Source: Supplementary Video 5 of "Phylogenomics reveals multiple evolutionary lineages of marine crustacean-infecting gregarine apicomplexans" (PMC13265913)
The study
The authors dissect marine crustaceans collected in British Columbia, Canada, isolate single gregarine cells (apicomplexan symbionts of invertebrates), record their shape and behaviour under the light microscope, and sequence single-cell transcriptomes to place them on the apicomplexan tree.

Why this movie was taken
It is part of the description of live cells of Ganymedes themistos, a previously described species, here from the amphipod Themisto libellula caught in light traps at Galiano Island. The cells of this species were found as gamonts in caudo-frontal syzygy: two cells joined end to end, the posterior of the front cell (primite) against the anterior of the rear cell (satellite). Single panel, transmitted light, inverted microscope with a colour camera; no stain or fluorescent marker is described, so colours are not reporters. Other material in the field is not identified. No clock or scale bar is visible in the frames supplied; frame interval and playback speed are not stated.

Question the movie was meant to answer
What movement or change of shape, if any, do the joined cells show, and in which part of them?

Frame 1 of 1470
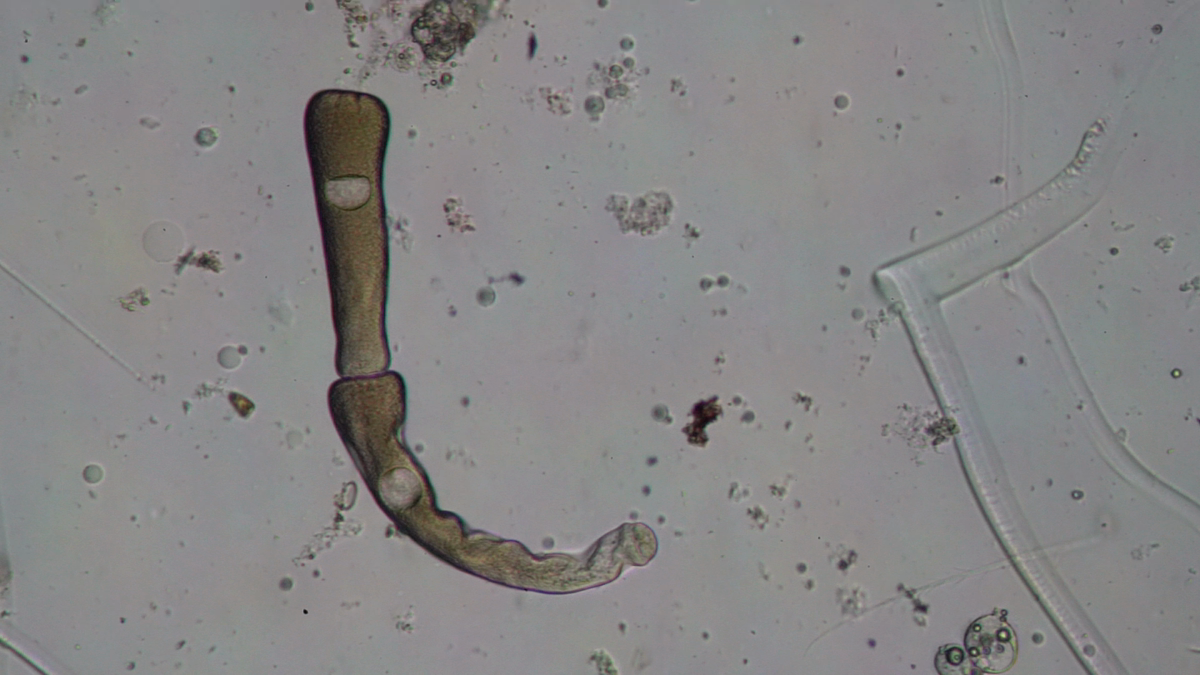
Two gregarine gamonts are joined end to end in caudo-frontal syzygy, the pairing that in gregarines generally precedes encystment together and gamete formation. The curved cell is most likely the primite: its free end narrows to a pale neck carrying a rounded knob set off by a collar-like line. That fits an epimerite, the front attachment organelle, which is rounded in several related gregarines of crustaceans [PMC3069048], and the study lists this movie as showing the epimerite. The straighter cell would then be the satellite, its narrower front set against the primite's broad rear across a sharp septum-like boundary and its blunt free end its rear. Each cell has one clear, granule-free body, its nucleus, in its rear third. The surrounding cytoplasm is dark with granules, probably the storage carbohydrate amylopectin, as in related gregarines [PMC3069048].

Gregarines typically glide by actin-myosin motors in the pellicle, and many also bend or contract using cortical fibres. The movie asks which of these the pair uses, and in which part.

At this moment the satellite is nearly straight and smooth-sided, while the primite is curved through almost a right angle. Its pellicle is folded along the concave side and smooth along the convex side, as expected if one flank has shortened, by active contraction or passive buckling. One frame cannot tell active bending from a fixed or damaged shape.

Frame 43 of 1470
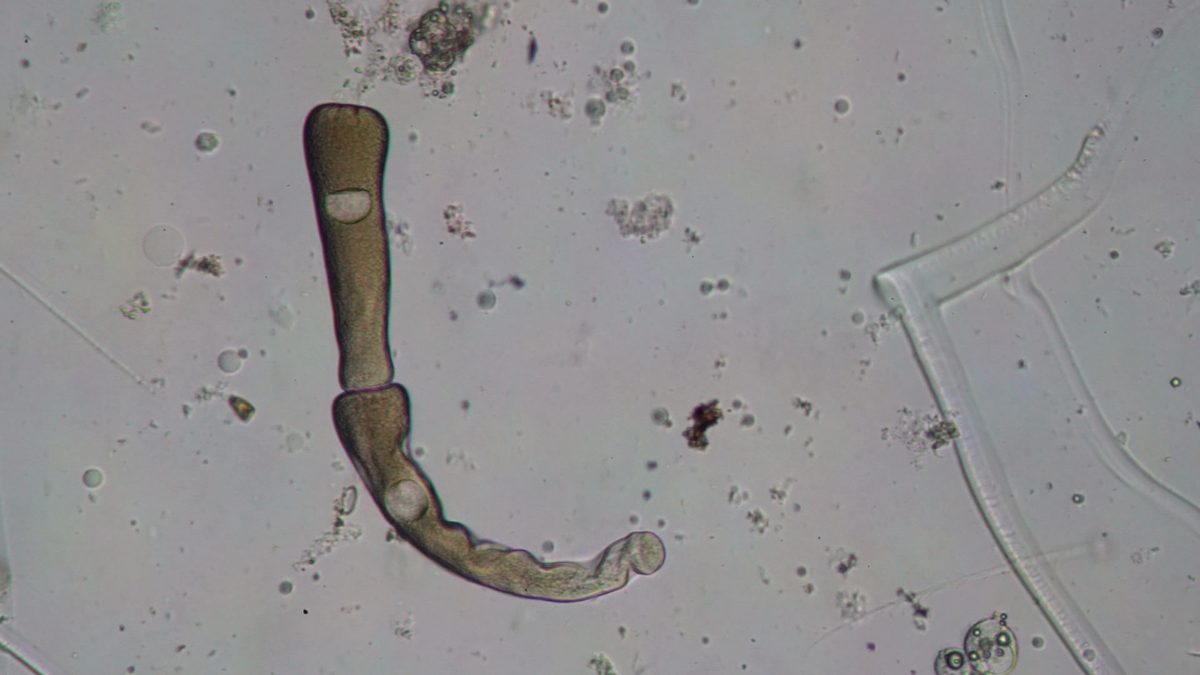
The pair moves as one unit without a clear bend or contraction: both cells have shifted slowly toward the primite's free end, by only 3–4% of the satellite's length relative to the surrounding debris, while turning about a degree. The satellite keeps its length, both nuclei travel with their cells, and the junction holds, so the two pellicles are firmly attached.

The direction is the one expected for gliding, because in other gregarine pairs the satellite passively follows an active primite [PMC3849649]. The epimerite end, however, also moves partly sideways instead of along the line of its neck. Over so short a path, slow actin-myosin gliding and passive drift or a gentle push cannot be separated.

The primite keeps its bend and the folds along its concave side, with at most slight sharpening there. The curve is therefore held over this interval, either by sustained tension in the cortex or because the shape is fixed; neither can yet be excluded.

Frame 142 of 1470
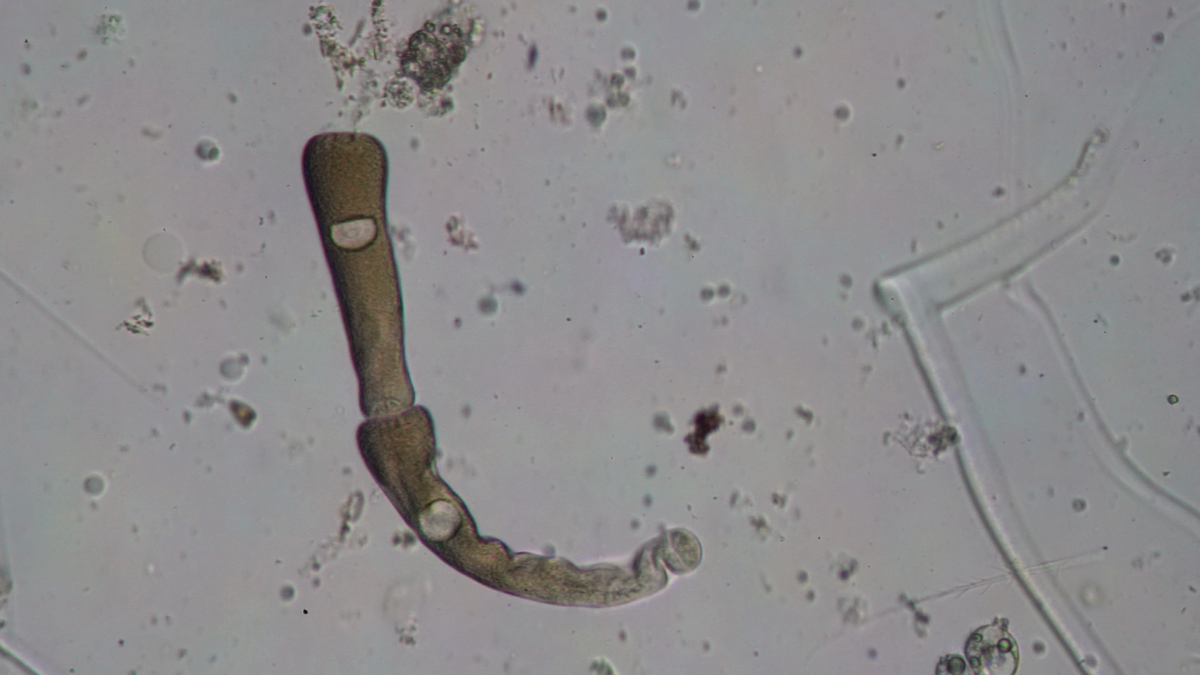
The pair is still travelling primite-first, now by about a tenth of the satellite's length, and the motion looks like slow gliding. The satellite follows nearly along its own axis while turning about 5 degrees, the primite's nucleus advances obliquely, and its front moves along the line of the body, so both cells follow the arc set by the primite's bend. Nearby debris barely moves, which argues against bulk flow, although a gentle push rotating a stiff pair could look similar. Gliding would probably rely on actin-myosin motors in the pellicle, as shown for other eugregarines [PMC3849649].

The main bend and its folds are carried along unchanged, so propulsion does not seem to need a travelling wave of bending. Only the narrow neck behind the epimerite kinks more tightly, leaving a deep notch on its outer side, perhaps through local contraction or resistance at the leading end, though defocus there limits the reading.

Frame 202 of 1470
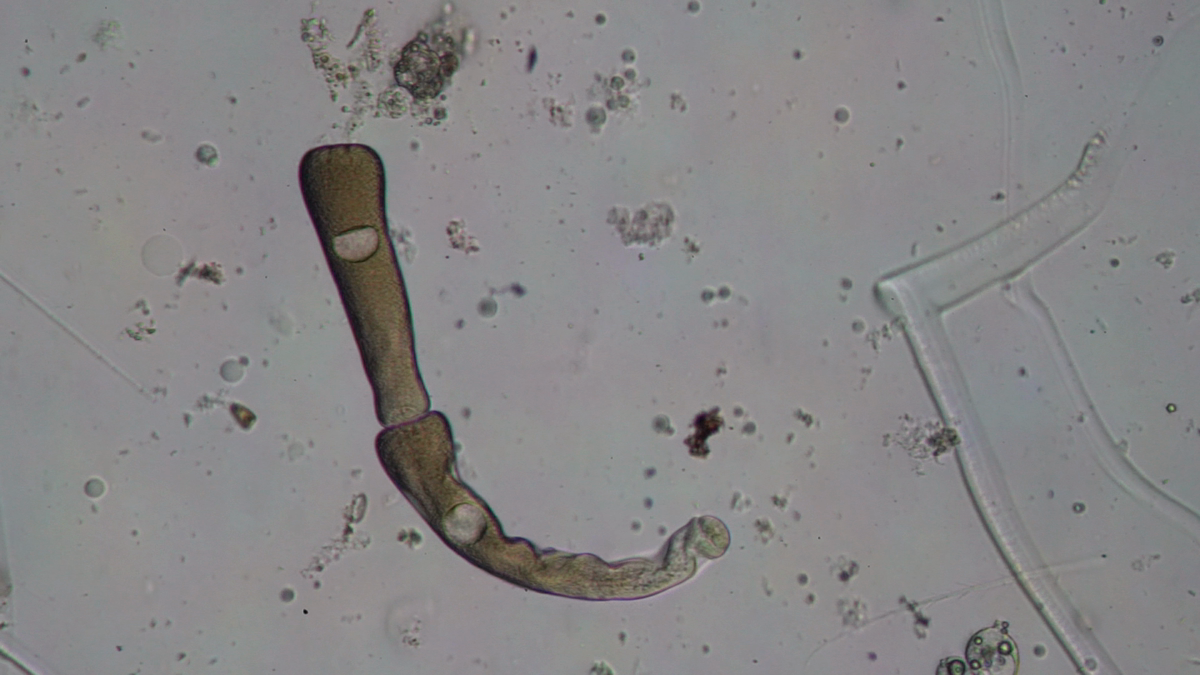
The pair keeps travelling primite-first along its own curve, turning almost as one rigid body. Both cells rotate by about 4 degrees around a point on the bend's concave side, so the epimerite advances about a tenth of the satellite's length and the satellite's rear follows by less than half as much. Background debris stays put, which weakens bulk flow. The debris clump behind the satellite's rear shifts with it, perhaps tethered by mucus, which gliding gregarines are known to shed [PMC3849649]. Gliding along a fixed arc would produce this motion, but so would a push on a stiff pair.

The satellite's length, the junction, the main bend and its folds hold, so no travelling bend drives the movement. The clearest shape change is at the primite's front: the narrow neck partly unfolds and the rounded epimerite swings outward, even allowing for sharper focus. The earlier kink was therefore reversible, whether through cortical relaxation or passive release.

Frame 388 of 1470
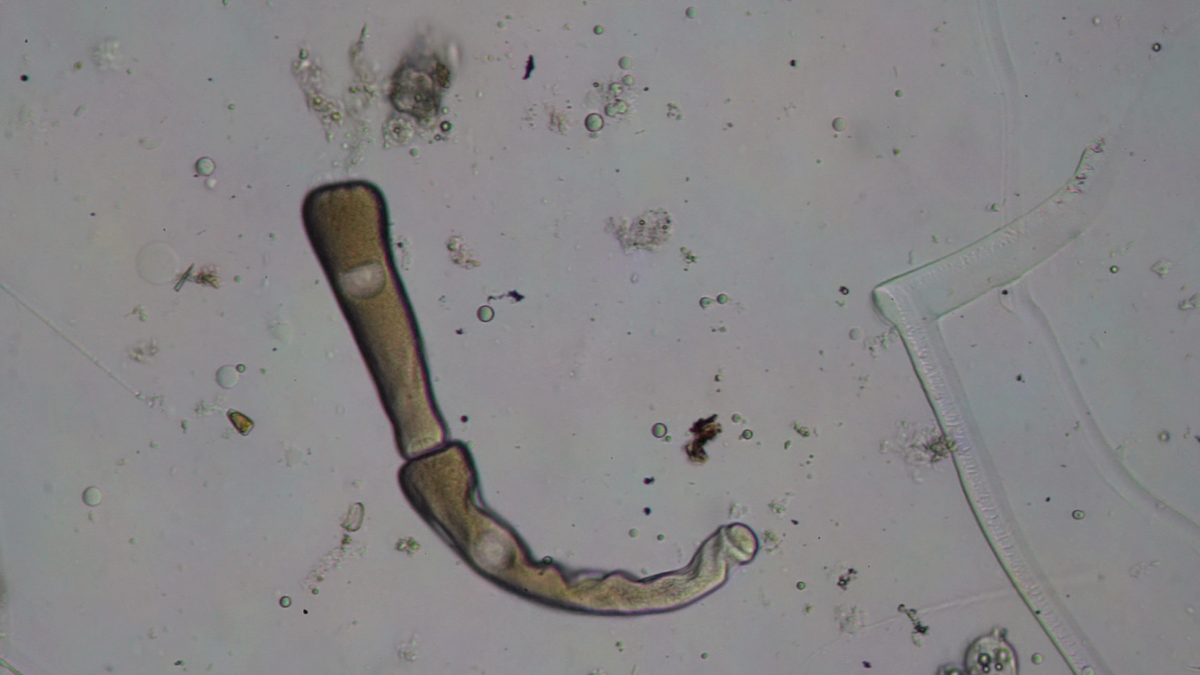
The pair continues its slow, primite-first travel, and it looks like gliding along a curved track: the epimerite and the satellite's rear cover similar distances, about an eighth and a ninth of the satellite's length. Each region moves nearly along its own axis: the satellite follows straight down its length, the primite's nucleus moves obliquely and the front follows its bend, while the pair turns about 4 degrees. The advance is uneven. Both cells fade to a near-stop together around frame 285 and then set off again, without any body stroke. Discontinuous gliding with stops is usual in other eugregarines [PMC3849649], and it suits varying actin-myosin traction or adhesion, though an uneven outside pull or push on a stiff pair remains possible.

Debris behind the satellite partly follows while other particles stay nearly still, supporting a mucus tether and arguing against general flow.

The satellite's length, the junction and the primite's bend hold. The folds and narrow neck look sharper, but focus has shifted, so I would not call this contraction.

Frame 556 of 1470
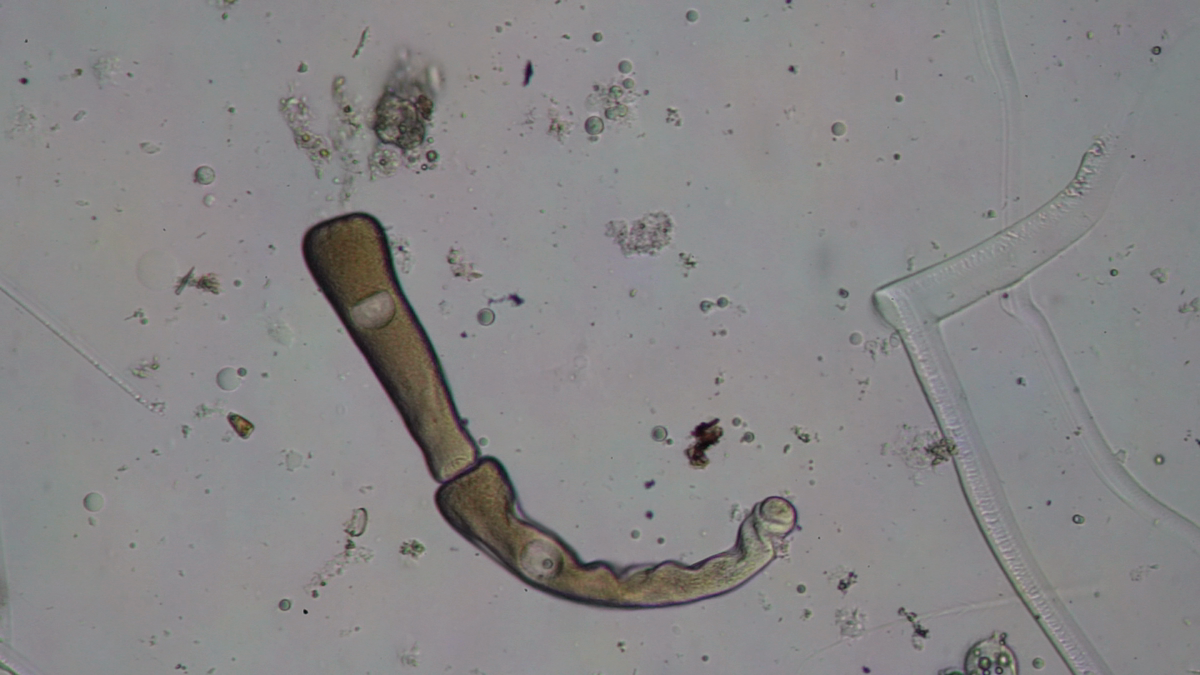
The pair almost stalls at first, then sets off again primite-first, so its travel remains intermittent. Over the whole interval the satellite's rear advances about a tenth of that cell's length, the epimerite about a sixth, and both cells turn together by roughly 7–8 degrees, the largest turn so far. Loose debris alongside stays put, so bulk flow cannot explain the restart. Traction or adhesion along the pellicle probably varies, although an uneven outside pull could do the same. The clump behind the satellite keeps roughly its spacing and swings with the pair, as if held by mucus.

The satellite's length and slight curve, the junction and the primite's main bend are conserved, so no bending wave drives this motion. Only the neck behind the epimerite stands steeper and more kinked, bringing the epimerite about 2% closer to the junction, perhaps from local contraction or resistance at the leading end. A small dark-rimmed body now overlapping the primite's nucleus is a droplet outside the cell: it keeps its place in the debris field while the primite slides across it.

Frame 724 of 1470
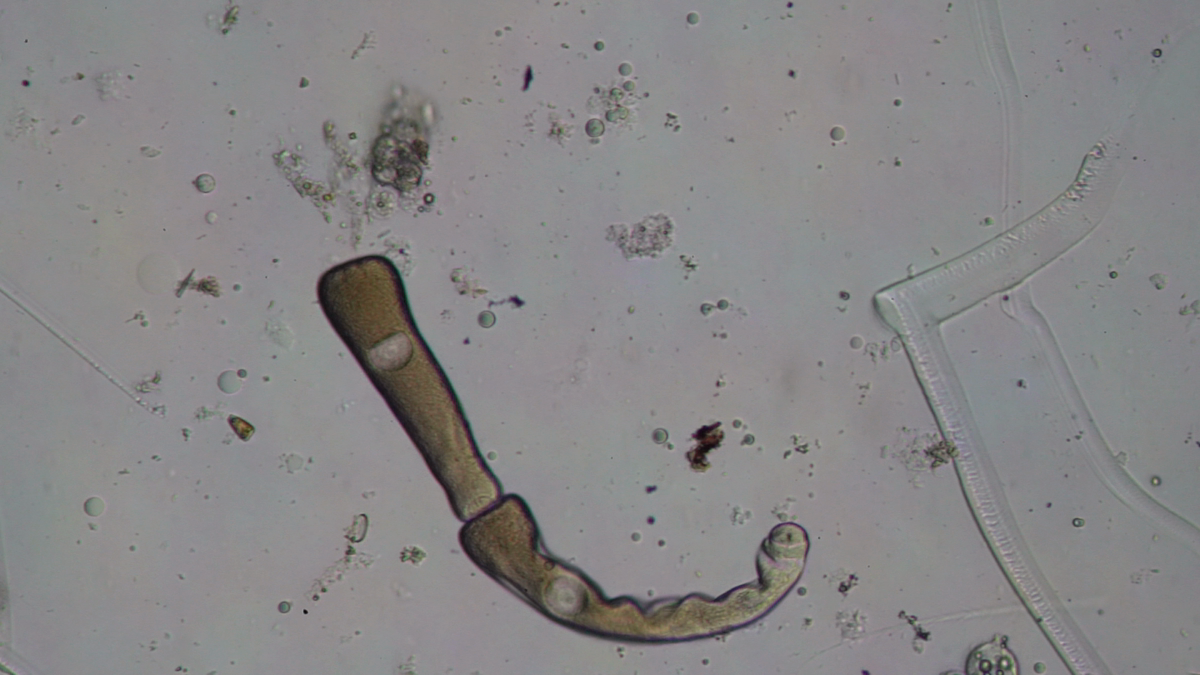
The pair keeps moving primite-first without stopping, dipping near frame 610 and then reaching about twice its initial rate by the end, but it no longer follows its own curve. The satellite advances about a sixth of its length with only a couple of degrees of turn, while the primite's front is carried sideways and partly opposite to the way the epimerite points. This weakens the curved-track reading: traction by the satellite or the primite's rear half could carry the front passively, as could a push on the pair. The clump behind still follows, whereas other debris stays put.

The primite's front curls slightly inward, shortening the distance from junction to epimerite by roughly 4%, and its kinked neck smooths into a rounder hook with folds on the concave side. The main bend does not change, so the flexibility lies in the neck and epimerite, through cortical contraction or drag. The satellite and junction hold their shape.

The dark-rimmed droplet stays fixed as the primite's nucleus slides off it, a direct sign that the cell moves over its surroundings.

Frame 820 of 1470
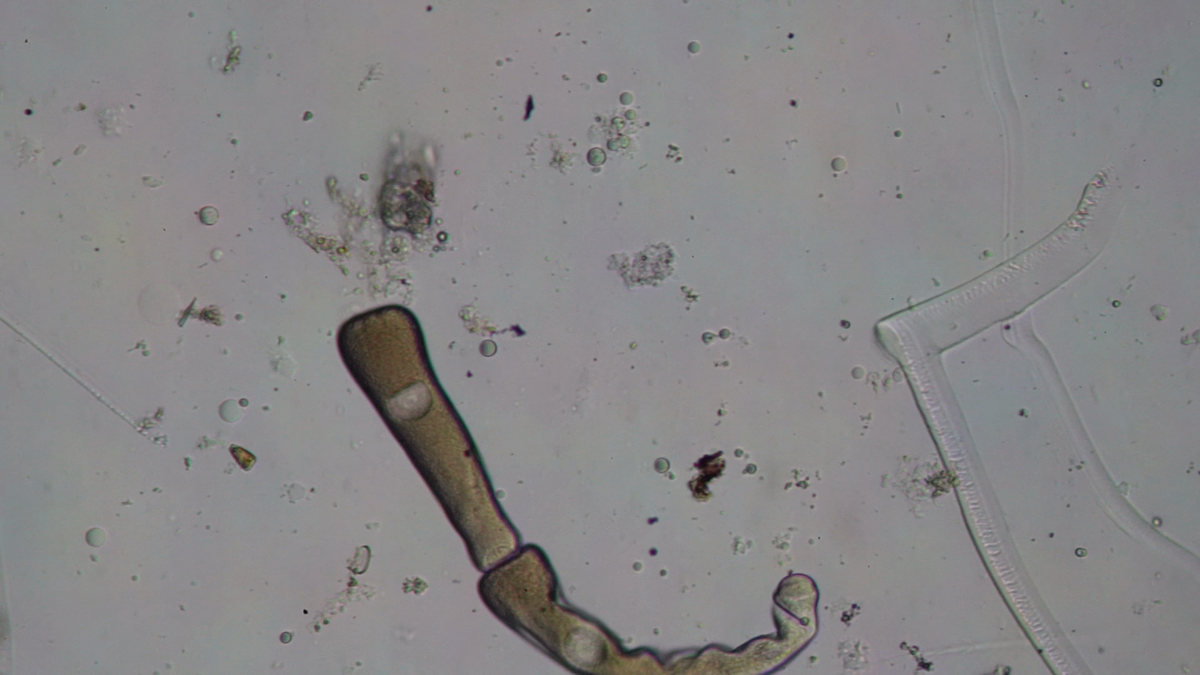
The pair keeps travelling primite-first but slows: by the second half of the interval it moves at roughly two-thirds of its initial pace. Measured against debris, because the stage shifts near the end, the satellite covers about a tenth of its length without measurable turning. It moves some 15 degrees off its own axis, nearly parallel to the primite's rear half. The primite's rear half could therefore be supplying the traction and towing the satellite through the junction, although a push on the stiff pair would look similar. The satellite's edge slides over a fixed dark particle and seems to nudge a nearby droplet, so the cells move relative to the surface and are not carried by flow. The clump behind still follows, lagging slightly.

The epimerite again advances less than the rest, ending about 3% closer to the junction, and the rounded hook becomes a more angular, creased neck. Local cortical contraction or compression by drag would explain this. The satellite and the primite's main bend show no comparable change, so flexibility remains concentrated at the primite's front.

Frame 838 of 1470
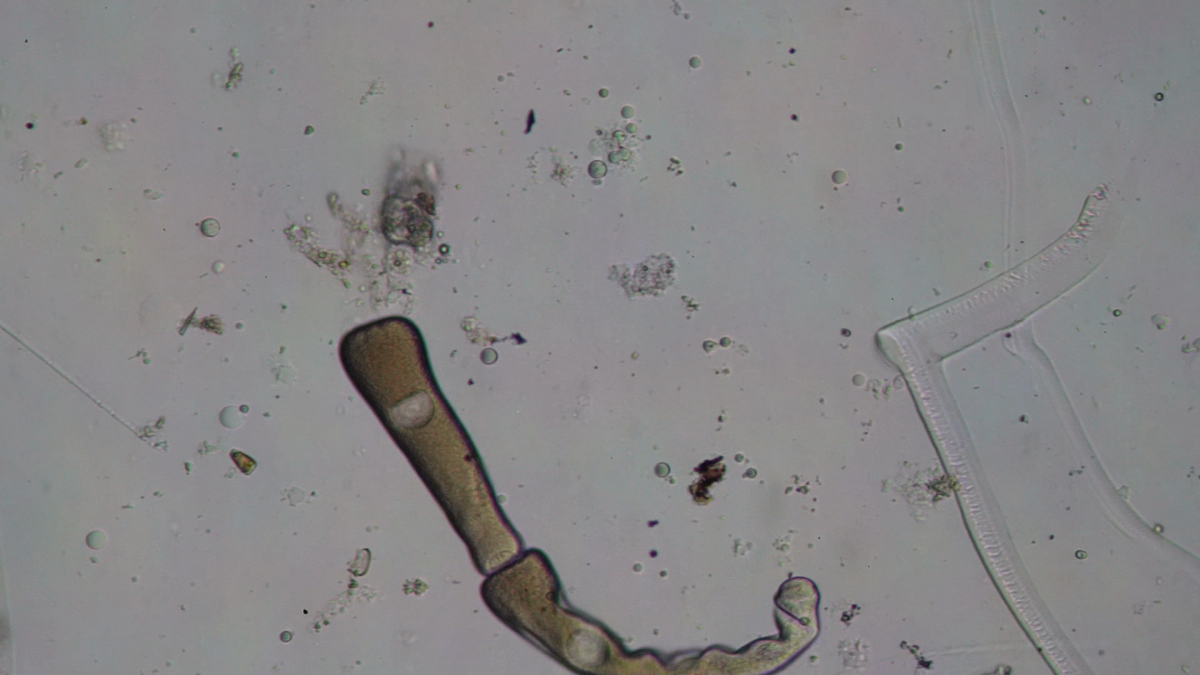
The pair probably keeps creeping primite-first, but only by about 1% of the satellite's length relative to nearby debris. That is near the limit of measurement and gives no sign of a renewed push or a reversal. The large jumps in position are shared by cells and debris, so they are stage movement and not gliding.

Neither cell shows a convincing active shape change. The satellite looks slightly shorter, but the surrounding debris field is compressed lengthwise by a similar amount, so this is image distortion during the stage movement and not contraction. The junction, both nuclei and the primite's folds and creased neck keep their arrangement.

The hooked front of the primite therefore holds its recent bend through the repositioning, without springing back or tightening. Cortical tension or a mechanically set pellicle could maintain it. This brief interval cannot separate those, nor settle whether slow traction or an outside push moves the pair.

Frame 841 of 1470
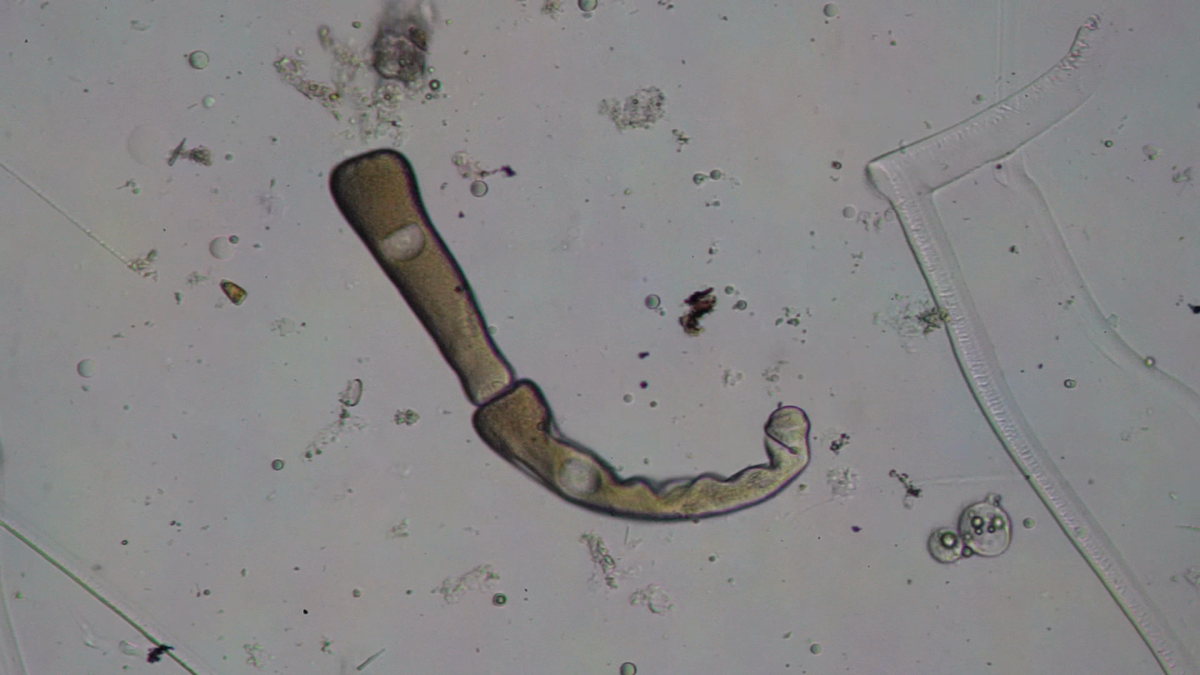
The pair shows no measurable travel or change of shape over these few frames. Both cells, their nuclei and the surrounding debris shift together by the same amount, so this is the stage bringing the whole primite back into view. Any gliding is too slow to register over so short a time, so the interval does not show that the pair has stopped.

With the whole primite visible again, the bend is clearly confined to that cell: the satellite stays nearly straight and the junction is intact. The primite's concave flank remains scalloped in front of its nucleus, and its front keeps the creased hook behind the epimerite, consistent with one flank held shorter than the other. Thin, clear margins also separate the granular cytoplasm from the outer edge on both flanks of the primite's rear half, so its convex side is not uniformly smooth. These are probably slack pellicle folds or granule-free cortex, and they do not reveal whether contraction or passive buckling made the bend.

